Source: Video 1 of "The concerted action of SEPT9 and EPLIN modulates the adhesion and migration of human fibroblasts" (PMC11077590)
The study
The authors change the levels of two cytoskeletal proteins, the septin SEPT9 and the actin-bundling protein EPLIN, in cultured human skin fibroblasts, and test what this does to cell adhesion, cell migration and actin structures.

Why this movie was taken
It is part of the basic description of where the two proteins are in living cells. Cells stably expressing GFP-SEPT9 (green) were transfected with mRuby-EPLIN (magenta), so cells may differ in how much of each label they carry. DNA is stained with SPY650-DNA (blue), added 15 h before microscopy. The cells are most likely the 1306 dermal fibroblast line, as in the matching figure; the video caption does not name the line. One panel, three colours merged. Confocal z-stacks, probably shown as average projections as in the matching figure; 25 frames about 7.5 min apart, with a printed clock from 00:00 to 03:00 h. The scale bar is unlabelled in the frames; it is 10 µm in the matching figure.

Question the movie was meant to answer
Where are SEPT9 and EPLIN in living fibroblasts over time, and how do their distributions compare?

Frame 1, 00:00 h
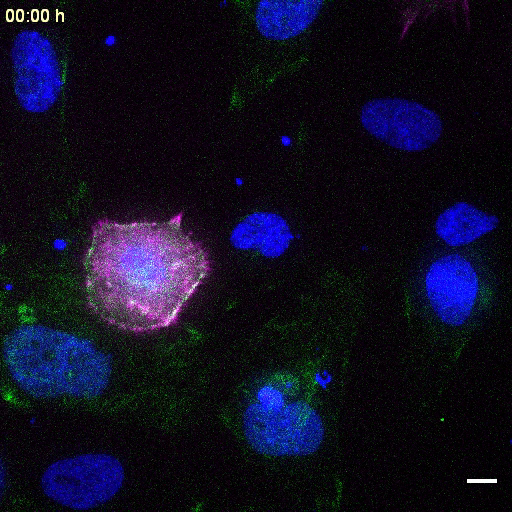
Dermal fibroblasts pull on their substrate through contractile actin bundles anchored at adhesions, and the two tagged proteins both act on that actin. From other work, SEPT9 joins other septins in octamers that polymerise into filaments (PMC8928218), often along stress fibres and membrane, while EPLIN cross-links and stabilises actin filaments (PMC4661189). The movie asks whether the two proteins occupy the same structures as a living cell changes shape.

One cell carries strong signal from both. It is compact, about 40 µm across, with fairly straight edges between corners, as expected if cortical bundles are under tension between adhesion sites, although neither actin nor adhesions are labelled. SEPT9 and EPLIN coincide best along one straight edge and in short streaks inside the cell. They are not identical: EPLIN dominates the outermost rim and a pointed corner, perhaps a retraction remnant or small protrusion, whereas SEPT9 is relatively stronger along part of the opposite edge. The diffuse signal of both probably includes unassembled protein, boosted by overexpression.

Most neighbours show only faint SEPT9 fibres and patches and no clear EPLIN, and one partly visible cell carries EPLIN streaks without clear SEPT9, consistent with few cells having taken up the plasmid; missing EPLIN signal says nothing about endogenous EPLIN. The double-labelled cell's DNA is a weak, diffuse patch without the sharp outline of the neighbouring nuclei. Together with its compact form, this may mean that it is rounding for mitosis, but chromosomes are not resolved.

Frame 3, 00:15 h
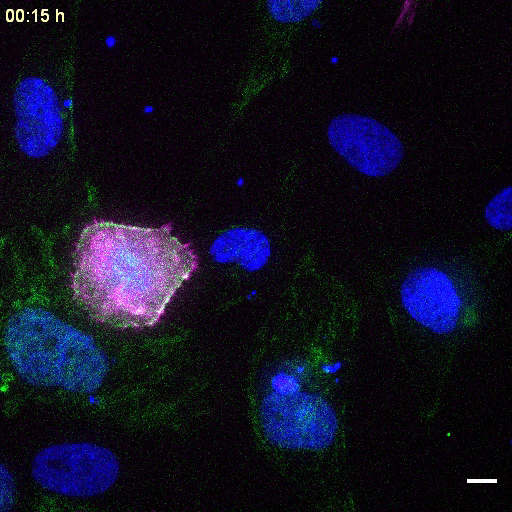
The double-labelled fibroblast draws in slightly and remodels its cortex: its body shifts about 4 µm, its footprint shrinks by about 6%, and the edge facing away from its large-nucleus neighbour straightens into a taut arc between corners. By 00:07 h both proteins have strengthened along this edge; by 00:15 h SEPT9 traces it as a fine line. This probably reflects actin bundling under myosin tension, with septins recruited to the bundles, but neither actin nor force is shown. Its DNA stays diffuse and without a sharp border, which still fits a cell rounding for mitosis.

EPLIN and SEPT9 separate most at the margin. EPLIN-rich spikes project beyond the SEPT9 line, mainly on the trailing side, where the earlier pointed corner has shortened. That favours retraction over protrusion there. The older co-labelled edge persists as the cell moves, so shared bundles outlast the short spikes.

Several neighbouring nuclei travel faster, up to about 15 µm, in different directions, which rules out stage drift as the main cause.

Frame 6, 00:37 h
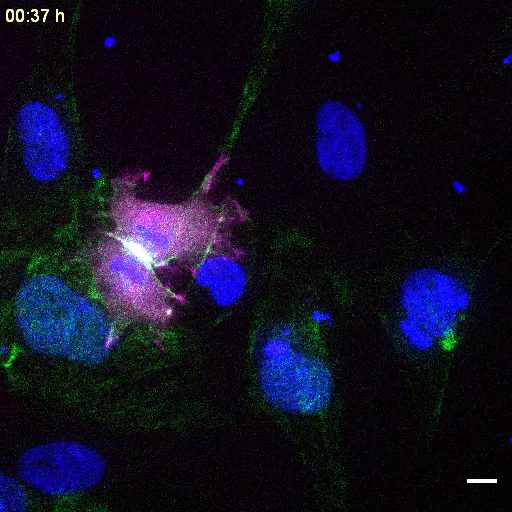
The double-labelled fibroblast divides. It is still one compact cell at 00:22 h, has a deep furrow at 00:30 h, and by 00:37 h is two daughters, each with its own compact DNA mass, facing each other across the cleavage plane. Its earlier compact form and diffuse DNA therefore probably belonged to a mitotic cell, and its EPLIN-rich spikes to retraction fibres left by rounding.

SEPT9 and EPLIN concentrate together at the furrow, then in an intense bar about 13 µm long between the daughters. From other work, loss of EPLIN impairs actin and myosin accumulation at the furrow (PMC4661189), while anillin recruits septins there and SEPT9 helps assemble the late ESCRT machinery of separation (PMC8600141). Here the signals are partly saturated, which prevents a fine comparison, and separation is not shown.

The daughters respread within about 7 min: their combined footprint grows from about 1,360 to 2,200 µm². EPLIN fills the new ruffles and spikes, while SEPT9 lines some edges and fibres behind them, so the proteins share the division site more closely than the protruding margin.

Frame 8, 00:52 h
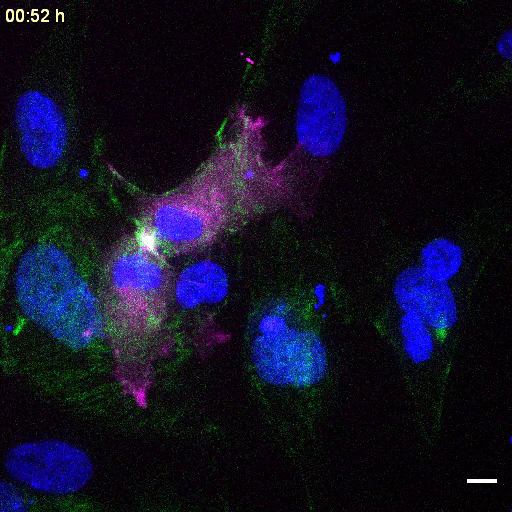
The daughters are crawling apart while a shared bridge still joins them. The bar between them has compacted from about 13 to 8 µm, so the furrow remnant is probably narrowing into a midbody. SEPT9 and EPLIN still overlap in its saturated core, with SEPT9-rich strands beside it; abscission is not visible.

Each daughter spreads away from the division plane. The one farther from the large-nucleus neighbour advances a broad, thin lamella at roughly 2 µm/min, while its sister extends about 20 µm the opposite way. Such opposed traction would stretch the bridge, though force is not measured. EPLIN fills the lamellae and their ruffled tips; SEPT9 stays behind in short fibres and along the concave side edge, probably where actin is bundled and under tension.

The daughter nuclei grow from about 100 to 185 µm², brighten and separate from about 13 to 21 µm, while both proteins dim over them, as expected from nuclear re-formation and flattening of the cells. In each daughter EPLIN also gathers beside the nucleus, away from the bridge, at about twice the surrounding level. SEPT9 rises less there, so cell thickness alone is unlikely to explain it; an organelle or protein aggregates could.

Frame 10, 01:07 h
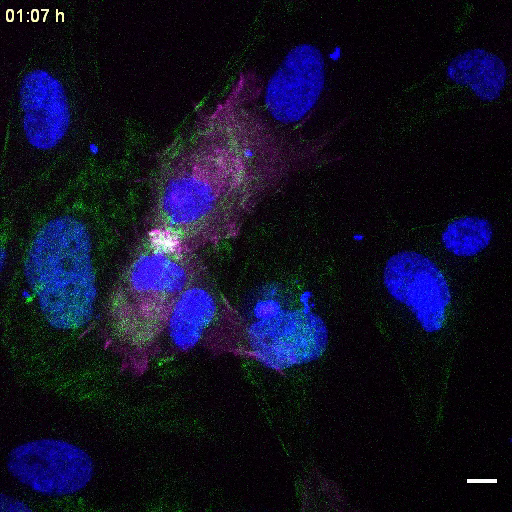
The daughters keep respreading but change direction before separating visibly. The far daughter's lamella broadens beside the neighbouring nucleus by 01:00 h; by 01:07 h its outer part has withdrawn, leaving thin EPLIN-rich spikes, probably retraction fibres. A new EPLIN-rich front grows on the opposite flank and fills in the concave edge. SEPT9 no longer traces that arc. It gathers instead, in both daughters, into curved strands that converge on the bridge and pass round the nucleus and its neighbouring EPLIN-rich pool, well inside the lamella. Probably the tensed edge bundle has been relieved and septins have moved to cortical or perinuclear bundles.

The sister pulls back its long tail by about 10 µm while EPLIN-rich membrane, apparently its own, advances sideways toward the lobed nucleus. EPLIN thus follows both advancing and retracting margins.

The daughter nuclei move from about 21 to 27 µm apart. EPLIN in the shared bright zone broadens from about 8 to 11 µm, with EPLIN-rich edges and flanking SEPT9, so my inference of steady narrowing into a midbody is weakened. Ruffles or new cell–cell contact may surround the bridge; abscission remains unresolved.

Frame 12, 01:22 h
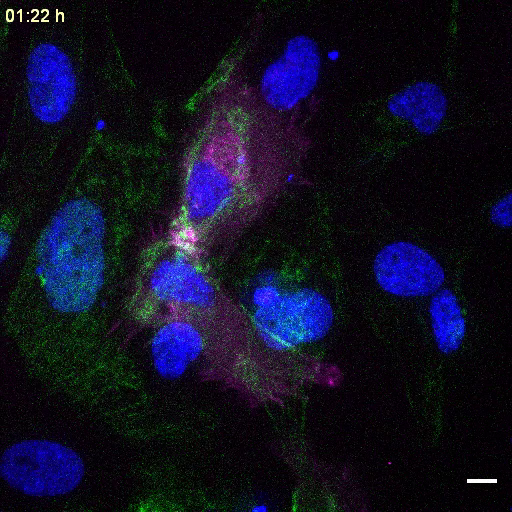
The daughters are repolarising while still joined. The sister gives up its old tail, leaving thin EPLIN-rich spikes, and turns its advance sideways: the lamella near the lobed nucleus is now continuous with its body, confirming that it is the sister's. Its front advances about 15 µm by 01:15 h, then slows. EPLIN fills the lamella and its tip, whereas SEPT9 stays mostly in curved bundles and a patch on the withdrawing side, with a fainter patch behind the front.

In the far daughter, the flank that had just protruded withdraws about 10 µm. The SEPT9 strands sharpen into a closed loop round the nucleus and the EPLIN-rich pool beside it: one strand lies on the withdrawn edge, consistent with renewed bundling under tension, while the other runs well inside the EPLIN-filled lamella. A separate SEPT9 strip outside this margin continues a long process that a neighbour has held since the start, so it probably belongs to that cell.

The nuclei separate from about 27 to 32 µm, and the neck narrows, leaving EPLIN spikes beside it. The bridge zone dims and resolves into EPLIN-rich clumps interlaced with SEPT9 strands, so the two proteins adjoin there as well as overlap. Narrowing has resumed, but abscission is not visible.

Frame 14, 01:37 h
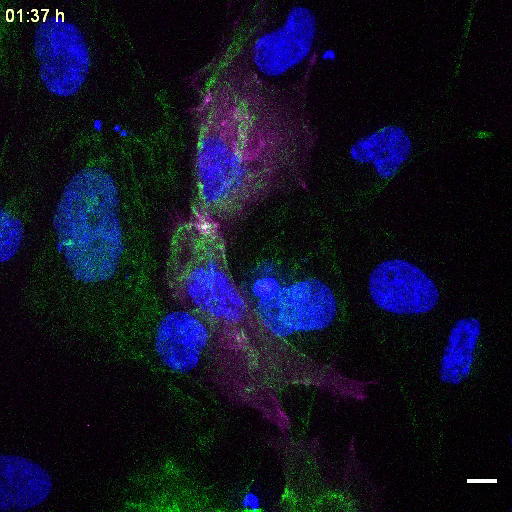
The daughters keep pulling apart and their shared bridge thins, while the sister elongates. Their nuclei separate from about 32 to 41 µm, and the bright bridge zone shrinks to about 5–6 µm by 01:37 h. EPLIN and SEPT9 still overlap in this compact core. SEPT9 bundles converge on it from both cells, most clearly as a loop between the bridge and the sister's nucleus, probably marking bundled cortex pulled taut by the retreating bodies. The sister's nucleus now ends in a fine strand of DNA about 5 µm long that points into this loop, so the stretching may reach the nucleus, or chromatin may be caught toward the bridge. The connection persists; abscission is not resolved.

The sister withdraws its flank facing the large-nucleus neighbour by at least 10 µm as its nucleus moves forward. Its front splits into two EPLIN-rich prongs: one beside the lobed nucleus advances about 12 µm, the other starts as a spike by 01:30 h and then broadens. SEPT9 stays behind them, faintly lining the concave edge between.

The far daughter holds its fan-shaped lamella. The neighbour's SEPT9 strip now overlaps its edge, with EPLIN spikes beyond, so ownership of that line has become uncertain.

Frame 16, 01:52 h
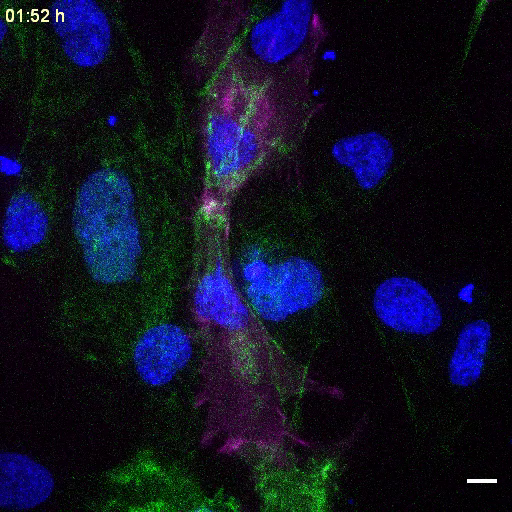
The daughters move apart faster while still tethered: their nuclei separate from about 41 to 51 µm. Most of the new length lies in the sister's rear, which is drawn into a narrow tail. Its SEPT9 loop straightens into roughly parallel strands, and its nucleus is drawn to a point that continues as a faint DNA strand toward the bridge. Both fit a taut tail, though force is not measured and trapped chromatin could also hold the strand. The bridge zone shifts toward the far daughter but stays about 6 µm across. EPLIN and SEPT9 share its core, with a SEPT9-rich collar on the sister's side; abscission is still unresolved.

The sister settles its two-pronged front into one. The prong beside the lobed nucleus withdraws to EPLIN-rich spikes, while a broad lamella advances about 15 µm, EPLIN-rich at its ruffled tip and with SEPT9 mostly behind, near the nucleus.

The far daughter's flank facing the lobed nucleus retracts, leaving EPLIN spikes, and SEPT9 lines the new concave edge. This supports SEPT9 gathering where cortex is withdrawn and probably bundled, while EPLIN also marks protruding margins.

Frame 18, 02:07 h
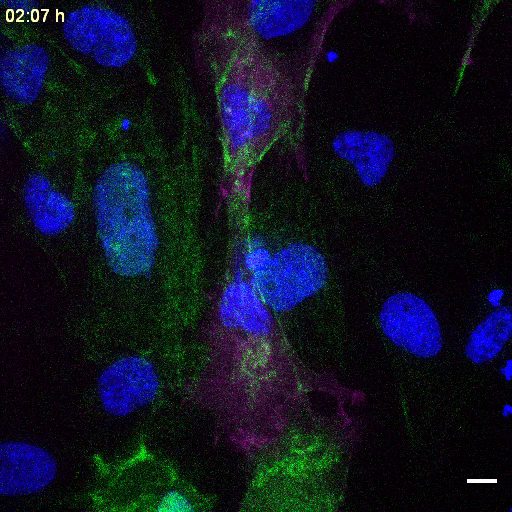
The daughters stretch and thin their connection further, and the bright division remnant loses its compact form. Their nuclei move from about 51 to 65 µm apart, mostly after 02:00 h and mostly because the far daughter's nucleus retreats. The shared SEPT9–EPLIN core dims by 02:00 h; by 02:07 h it is a slender neck with SEPT9 dots and strands, EPLIN-rich edges and EPLIN spikes beside it. The cortical scaffold is probably being disassembled or drawn out, though part of it may have left the imaged volume. The connection still looks continuous, so abscission is unproven. The sister's nucleus still sends a faint DNA strand toward the neck, passing beside the lobed neighbour's round DNA body.

In the far daughter, SEPT9 lines both edges converging on the neck, again consistent with bundled, tensed cortex. EPLIN marks its long lateral spike and an extension past the neighbouring nucleus.

The sister's main front stalls beside a SEPT9-rich neighbour, perhaps from contact, while EPLIN-rich membrane broadens on its flank. That neighbour also carries weak EPLIN throughout its body, so it is a second co-labelled cell. In the sister, SEPT9 remains behind as a curled mesh near the nucleus, separate from this protrusion.

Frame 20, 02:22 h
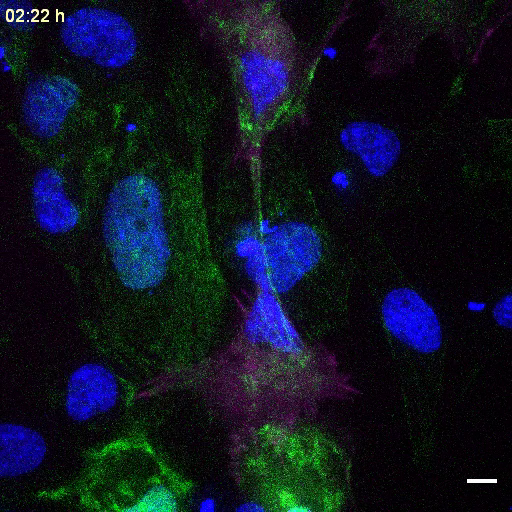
The daughters convert their neck into a long, thin tether. Their nuclei move from about 65 to 81 µm apart, and the neck narrows from about 8 to 2 µm while SEPT9 still runs through it as a nearly continuous line. Two SEPT9 strands extend from it over the sister's nucleus, probably cortical bundles aligned by tension. EPLIN is weak along the tether but marks its base at the far daughter, so SEPT9 now outlines the connection better. In other human fibroblasts, septin likewise stays along the bridge membrane and is thought to keep it from regressing under traction (PMC5823655). No gap is resolved.

Both nuclei taper toward the tether. The sister's is drawn out furthest, and its tip overlaps the nucleus of the lobed neighbour. The neighbour's round DNA body has accompanied that cell since the start, so it is not part of the sister. The taper may be a nucleus stretched by the tail or chromatin held toward the bridge, which in other cells delays abscission (PMC8699595).

The sister sends out an EPLIN-rich arm of about 20 µm along the margin of the large-nucleus neighbour, while its opposite flank withdraws to spikes. EPLIN-rich tips of its main front extend alongside or over the SEPT9-rich neighbour, so contact did not stop it. Its SEPT9 mesh disperses.

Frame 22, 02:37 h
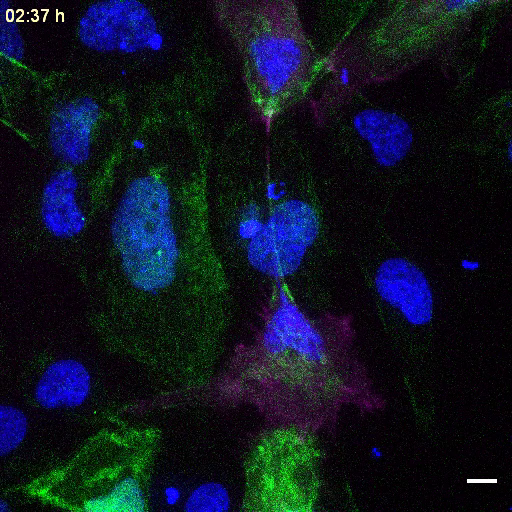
The daughters continue to pull their tether out, and it is losing its SEPT9 scaffold. Their nuclei move from about 81 to 90 µm apart, mostly after 02:30 h, and the tether thins from about 2 to 1 µm. By 02:37 h its far-daughter end carries faint EPLIN but little SEPT9. SEPT9 persists farther along and is concentrated at both bases, forming a V around the sister's tapered nucleus. Stretching may dilute the filaments, or cortex may retract into the cell bodies. EPLIN still marks a continuous line across the gap, so abscission is unproven.

The body of the sister's nucleus has pulled clear of the lobed neighbour's, but a fine DNA strand still runs from its tip into the tether for at least 5 µm before passing over that neighbour's nucleus. The strand is therefore real and not an effect of overlapping nuclei; whether it is stretched nucleus or trapped chromatin is open, and no DNA is seen in the far part of the tether.

The sister withdraws its main front from beside the SEPT9-rich neighbour and spreads EPLIN-rich lamella on its previously withdrawing flank; its long arm thins. An incoming EPLIN-positive cell, now with clear SEPT9 fibres, meets or overlaps the far daughter's SEPT9-lined edge.

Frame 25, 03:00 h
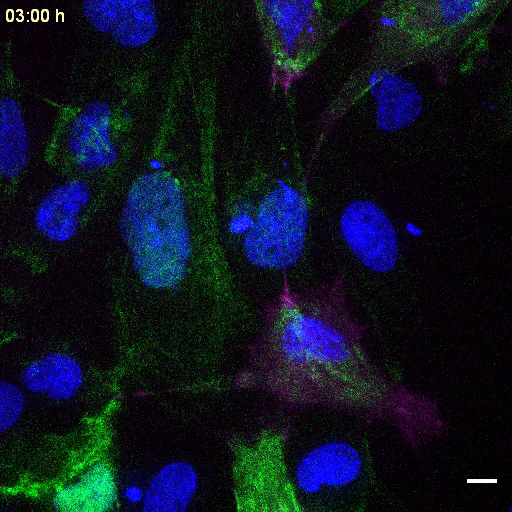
The daughters have probably separated. At 02:45 h only a barely detectable EPLIN thread still spans the gap; by 02:52 h it is gone from the far daughter's half, and both stumps retract. The sister's tapered nucleus becomes a more compact oval, its DNA strand shortening to a stub, and its SEPT9 V collapses into a patch capping it. The far daughter shortens its tail to EPLIN spikes with SEPT9 packed behind. This fits release of tension, whether by ESCRT-driven abscission or by rupture under traction, which human fibroblasts can use (PMC5823655); a thread below detection cannot be excluded. A SEPT9 dot left in the gap could be tether remnant. The nuclei move from about 90 to 105 µm apart, mainly as the far daughter retreats.

The sister repolarises. An EPLIN-rich lobe advances about 20 µm away from the large-nucleus neighbour and broadens at its tip, while its front near the SEPT9-rich cell withdraws and its opposite arm thins to a thread. By 03:00 h SEPT9 fibres align behind the new lobe, probably along actin bundles. EPLIN thus marks advancing and retracting margins, SEPT9 mostly the bundled cortex and fibres behind them; they coincided best at the division site.

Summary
The fibroblast divides with contractile cortex, then its daughters use protrusion and traction to crawl apart. From other work, SEPT9 filaments scaffold membrane and bundled actin, while EPLIN cross-links and stabilises actin filaments (PMC4661189). Until 00:22 h the double-labelled cell is compact with diffuse DNA, probably already mitotic, with both proteins on its edges. It furrows at 00:30 h and is two daughters by 00:37 h, with SEPT9 and EPLIN concentrated between them. The daughters respread within minutes and repeatedly repolarise: EPLIN fills lamellae, ruffles and the spikes left by retraction, and pools beside each nucleus, while SEPT9 lines concave edges and forms fibres and loops converging on the bridge. From about 01:22 to 02:37 h they draw the bridge into a tether that narrows to about 1 µm, as their nuclei move from roughly 32 to 90 µm apart and the sister's nucleus is pulled into a fine DNA strand. SEPT9 outlines the tether at 02:22 h, then fades from part of it. A barely detectable EPLIN thread remains at 02:45 h and is lost from the far half by 02:52 h; the stumps and the sister's nucleus relax, so the daughters have probably separated, a little over 2 h after furrowing. By 03:00 h the sister has a new EPLIN-rich lobe with SEPT9 fibres behind it.

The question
The movie answers this partly. SEPT9 and EPLIN share cortical edges and internal streaks (00:00 h) and overlap most at the division site (00:37–01:37 h), although partial saturation there early on prevents a fine comparison. They diverge elsewhere: EPLIN extends into protruding and retracting margins and gathers beside the nucleus, while SEPT9 stays mainly in fibres, concave edges, loops and strands near the bridge (00:52, 01:07, 01:37, 02:07 and 03:00 h). So their distributions overlap without matching. One dividing cell and its daughters carry most of the evidence; a SEPT9-rich neighbour with weak EPLIN and an incoming co-labelled cell enter only later, so typical interphase fibroblasts are poorly covered. Actin and adhesions are unlabelled, both proteins are tagged and probably overexpressed, and projection can superimpose structures at different heights; overlap does not show binding.

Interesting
1. SEPT9 gathers on edges that become concave or withdraw (00:52, 01:22, 01:52, 02:07 h). It could respond to tension, actin bundling or membrane curvature, to which human septins are sensitive in vitro (PMC10281262). The pattern is fairly certain, though one strip's owner is unclear; the cause is open. Test: image actin and myosin, relax edges by laser cutting or myosin inhibition, and culture cells on micropatterns with set edge curvature.

2. The sister's nucleus trails a fine DNA strand toward the tether from about 01:30 h, and the strand shortens once the link is lost. Either crawling stretches the nucleus along with its tail, or trapped chromatin holds it, which in other cells delays abscission (PMC8699595). The strand is clear, but no DNA is seen reaching the far daughter. Traction can rupture the bridge in human fibroblasts without ESCRT (PMC5823655); which route acted here is unresolved. Test: cut the tether early, or block migration while imaging a membrane marker, CHMP4B, lamin and a DNA-bridge marker.

3. A small round DNA body accompanies the lobed neighbour throughout. It is denser than that nucleus and also gives signal in the EPLIN channel, which the neighbour's nucleus lacks. That favours engulfed or attached debris, perhaps autofluorescent, though a micronucleus or nuclear bleb is possible. Confidence is low. Test: stain lamin, centromeres and a lysosome marker.

